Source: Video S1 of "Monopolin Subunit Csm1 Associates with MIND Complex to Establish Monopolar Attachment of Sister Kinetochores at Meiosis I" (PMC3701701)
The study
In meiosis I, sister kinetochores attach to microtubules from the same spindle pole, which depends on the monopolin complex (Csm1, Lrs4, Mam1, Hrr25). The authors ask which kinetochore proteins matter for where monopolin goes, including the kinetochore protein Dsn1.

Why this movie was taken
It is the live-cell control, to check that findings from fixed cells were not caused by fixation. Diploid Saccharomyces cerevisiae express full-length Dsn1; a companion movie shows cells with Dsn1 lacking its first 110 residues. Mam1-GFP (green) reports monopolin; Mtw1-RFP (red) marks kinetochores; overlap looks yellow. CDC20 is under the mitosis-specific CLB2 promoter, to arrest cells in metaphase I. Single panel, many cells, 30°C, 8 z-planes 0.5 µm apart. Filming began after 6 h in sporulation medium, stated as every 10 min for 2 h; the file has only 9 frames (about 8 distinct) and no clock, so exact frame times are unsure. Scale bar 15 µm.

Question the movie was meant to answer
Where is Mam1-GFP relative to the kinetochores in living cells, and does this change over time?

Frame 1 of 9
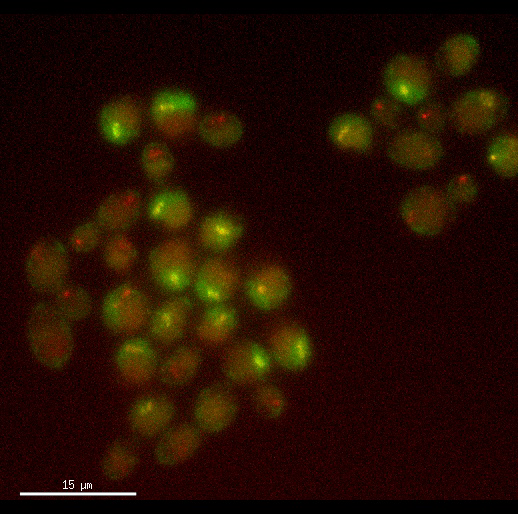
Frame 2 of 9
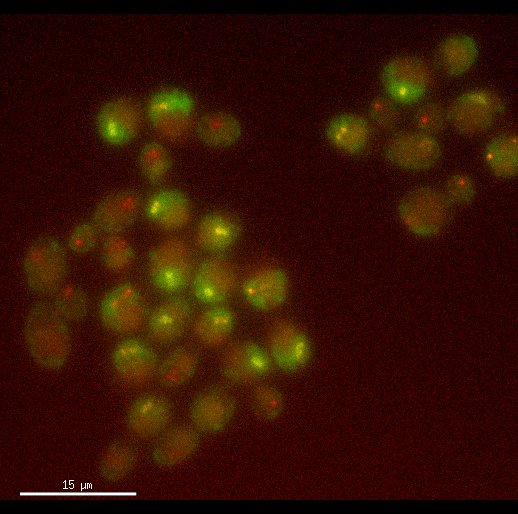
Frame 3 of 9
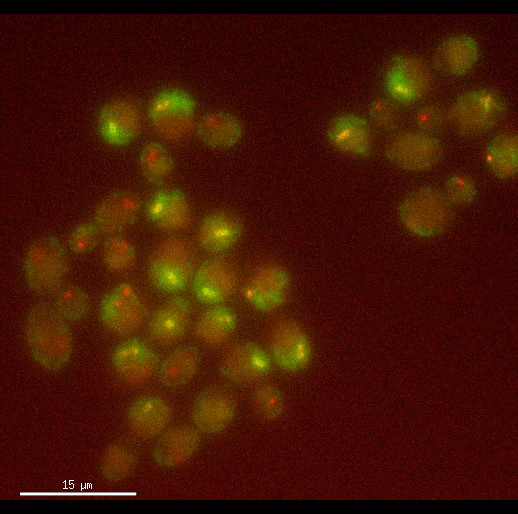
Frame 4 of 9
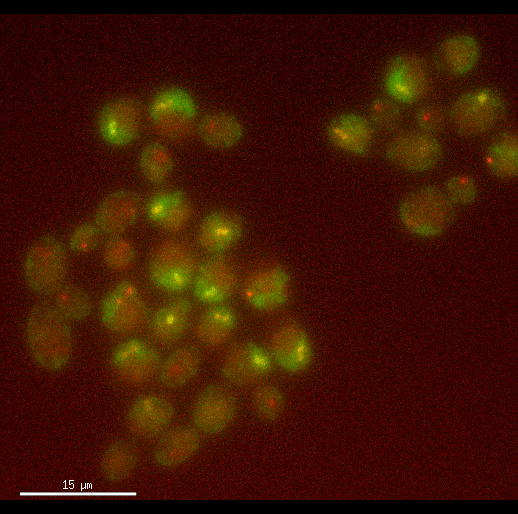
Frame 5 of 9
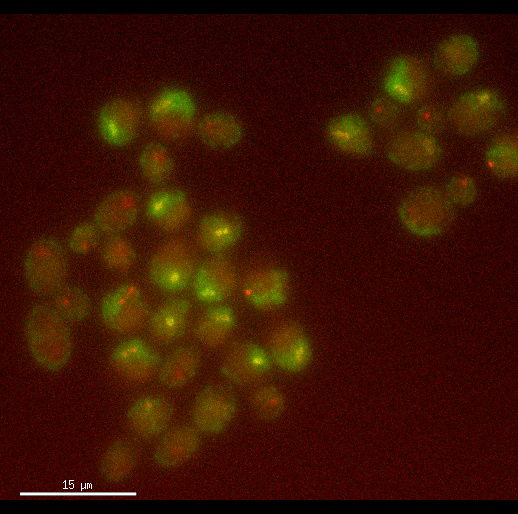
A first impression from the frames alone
Kinetochores move to the cell periphery first and lose their Mam1 afterwards. Seen: Mtw1 is interior and overlaps Mam1 in frame 1, is a bright compact peripheral focus still overlapping Mam1 in frame 2, has a weaker overlap in frame 3, and has no distinct Mam1 peak from frame 4 on. Mtw1 stays bright and Mam1 remains elsewhere in the cell. Established: Cdc20 depletion should hold homologs and monopolin in metaphase I. Inference: monopolin may be shed stepwise after kinetochores lose their normal spindle position, through escape into anaphase I, spindle collapse or detachment, while the whole-cell pool is not destroyed. It is one cell, and the cause is unknown.

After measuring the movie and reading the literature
Two cells lose monopolin from their kinetochores
In 2 of 17 yeast cells meant to be held in the middle of their first meiotic division, the kinetochores lost the protein Mam1 during filming, in one of them just after they moved to the cell edge, although the paper says Mam1 stayed on throughout in every cell analysed; why it was lost is untested.

Monopolin holds sister kinetochores together in meiosis I. This movie shows cells depleted of Cdc20 to stop them in metaphase I, with Mam1 reporting monopolin and Mtw1 marking kinetochores. The first reader saw one cell whose kinetochores went to the cell edge and then lost Mam1. What could not be tested comes first: there is no spindle, securin, DNA or viability marker and no raw z-planes, so the cause is open.

The observation holds. In the target cell the kinetochore focus moved about 1.3 µm between frames 1 and 2 and then stayed put. Its Mam1 contrast ran 37, 49, 37, then 19, 14, 18, 10, 14, 5, while Mtw1 stayed near 110. Only the first three values exceed every random point in the same cell. Diffuse Mam1 fell no more than in a neighbour. Bleaching, drift and lateral channel offset do not explain it. Part of the compaction is focus.

An automatic survey found 17 Mam1-positive cells. Two clearly lose Mam1 from a persistent Mtw1 focus: the target and a cell at the right edge of the field, which falls from 73 to 17 by frame 4. Movement before loss was seen in only one of 17, since the second cell's focus was already peripheral in frame 1. A third cell, (340,136), halves its Mam1 without moving, and a weak fourth declines. Movement is therefore not shown to be needed for loss.

The edge cell probably has a second kinetochore mass 3.8 µm away in frame 2 and 5.0 µm in frame 7. Green signal joins the two masses, but the second lies on the image border and is missing in several frames, so a neighbour is not excluded. The target shows no clear second mass. I favour escape into anaphase I with ordinary monopolin release, at about 50%. Collapse onto one pole and deterioration under imaging remain real rivals. Fig. 1 argues against simple spindle loss, because benomyl leaves Mam1 in place.

The mutant movie cannot test the loss, as its kinetochores carry almost no Mam1.

The paper does not report the event. It says enrichment was maintained in 100% of 60 cells. Fig. S4 is a still of selected cells; Figs 1, 5 and S6 score fixed cells, with about 5-10% lacking Mam1 at kinetochores. Whether these two cells were counted is unknown.

Monopolin removal around the end of meiosis I is already stated in print, and cells under this block were reported to stay mononucleate. The finding is a small exception to the paper's statement, with an unknown cause.

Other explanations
1. Spindle collapse or detached kinetochores clustering at one pole (about 20%). For: single focus with undiminished Mtw1 in the target. Against: Fig. 1B-C shows that benomyl removes nearly all metaphase I spindles yet leaves Mam1 overlap about 56-62%, as without drug, so spindle loss alone should not remove Mam1; also the probable second mass in the edge cell.
2. Cell deterioration from light or flow (about 20%). For: the target outline becomes dented; both cells change in the same frames; cell (340,136) halves its Mam1 without moving, and (127,348) weakens. Against: the diffuse Mam1 pool and Mtw1 stay near control levels.
3. Focus, bleaching, scaling or channel offset (about 4%). Against: Mtw1 stays sharp, 13 of 17 cells keep Mam1 in step with Mtw1, and no clear displaced peak is found. A z-offset between channels cannot be tested.
4. A different kinetochore cluster coming into view in the target (about 6%). For: 10 px jump between frames 1 and 2. Against: no second focus in frame 1, and the peripheral focus still carries Mam1 in frames 2-3.

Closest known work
Nearest opened: PMC10577557 (passages). It states, citing Tóth 2000, that monopolin loads in prophase and is removed at the onset of metaphase II, that Cdc20 drives Spo13 degradation at anaphase I, and that spo13Δ cells fail to retain monopolin at metaphase I. Same: monopolin leaves kinetochores around the end of meiosis I. Differs: not cells under a Cdc20 block, and no kinetics at a kinetochore focus in the passages read.
PMC6823300 (opened): the closest assay, live Mam1-GFP with Mtw1-tdTomato (Fig. 4f, figure not viewed); no timing of loss against kinetochore movement in the text read.
PMC6806570 (opened): Mam1 is expressed from pachytene to metaphase I.
PMC3815228 (opened): PCLB2-CDC20 cells remained mononucleate throughout, which weighs against frequent escape.
PMC6547162, PMC3525924, PMC6222564, PMC6426077, opened: recruitment, arrest or cohesin; no matching time course in the passages read.
Left as new: only two cells in a block that the paper says never lose Mam1. The primary 2000-2004 papers were not read.

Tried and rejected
Global drift, repeated frames, clipping, bleaching, lateral channel offset and per-frame scaling were measured; none explains the loss. A second Mtw1 mass in the target was sought by filtering and averaging and not found. The first tracking pass lost the target focus in frame 2 (Mam1 9.7 at the wrong place) and was re-measured. A neighbour near (115,305) with two Mtw1 foci had no clear Mam1 peak from frame 1, so it shows no transition. My earlier claims that the edge cell was seen to reach the edge first, and that cells o (149,406) and m (162,107) fade without moving, are withdrawn: the edge focus was peripheral from frame 1, and o and m keep their Mam1-to-Mtw1 slope (0.63 to 0.57 and 0.55 to 0.49); their spot contrasts of 0.45 and 0.42 fall together with Mtw1. Only (340,136) shows a clear partial decline in place.

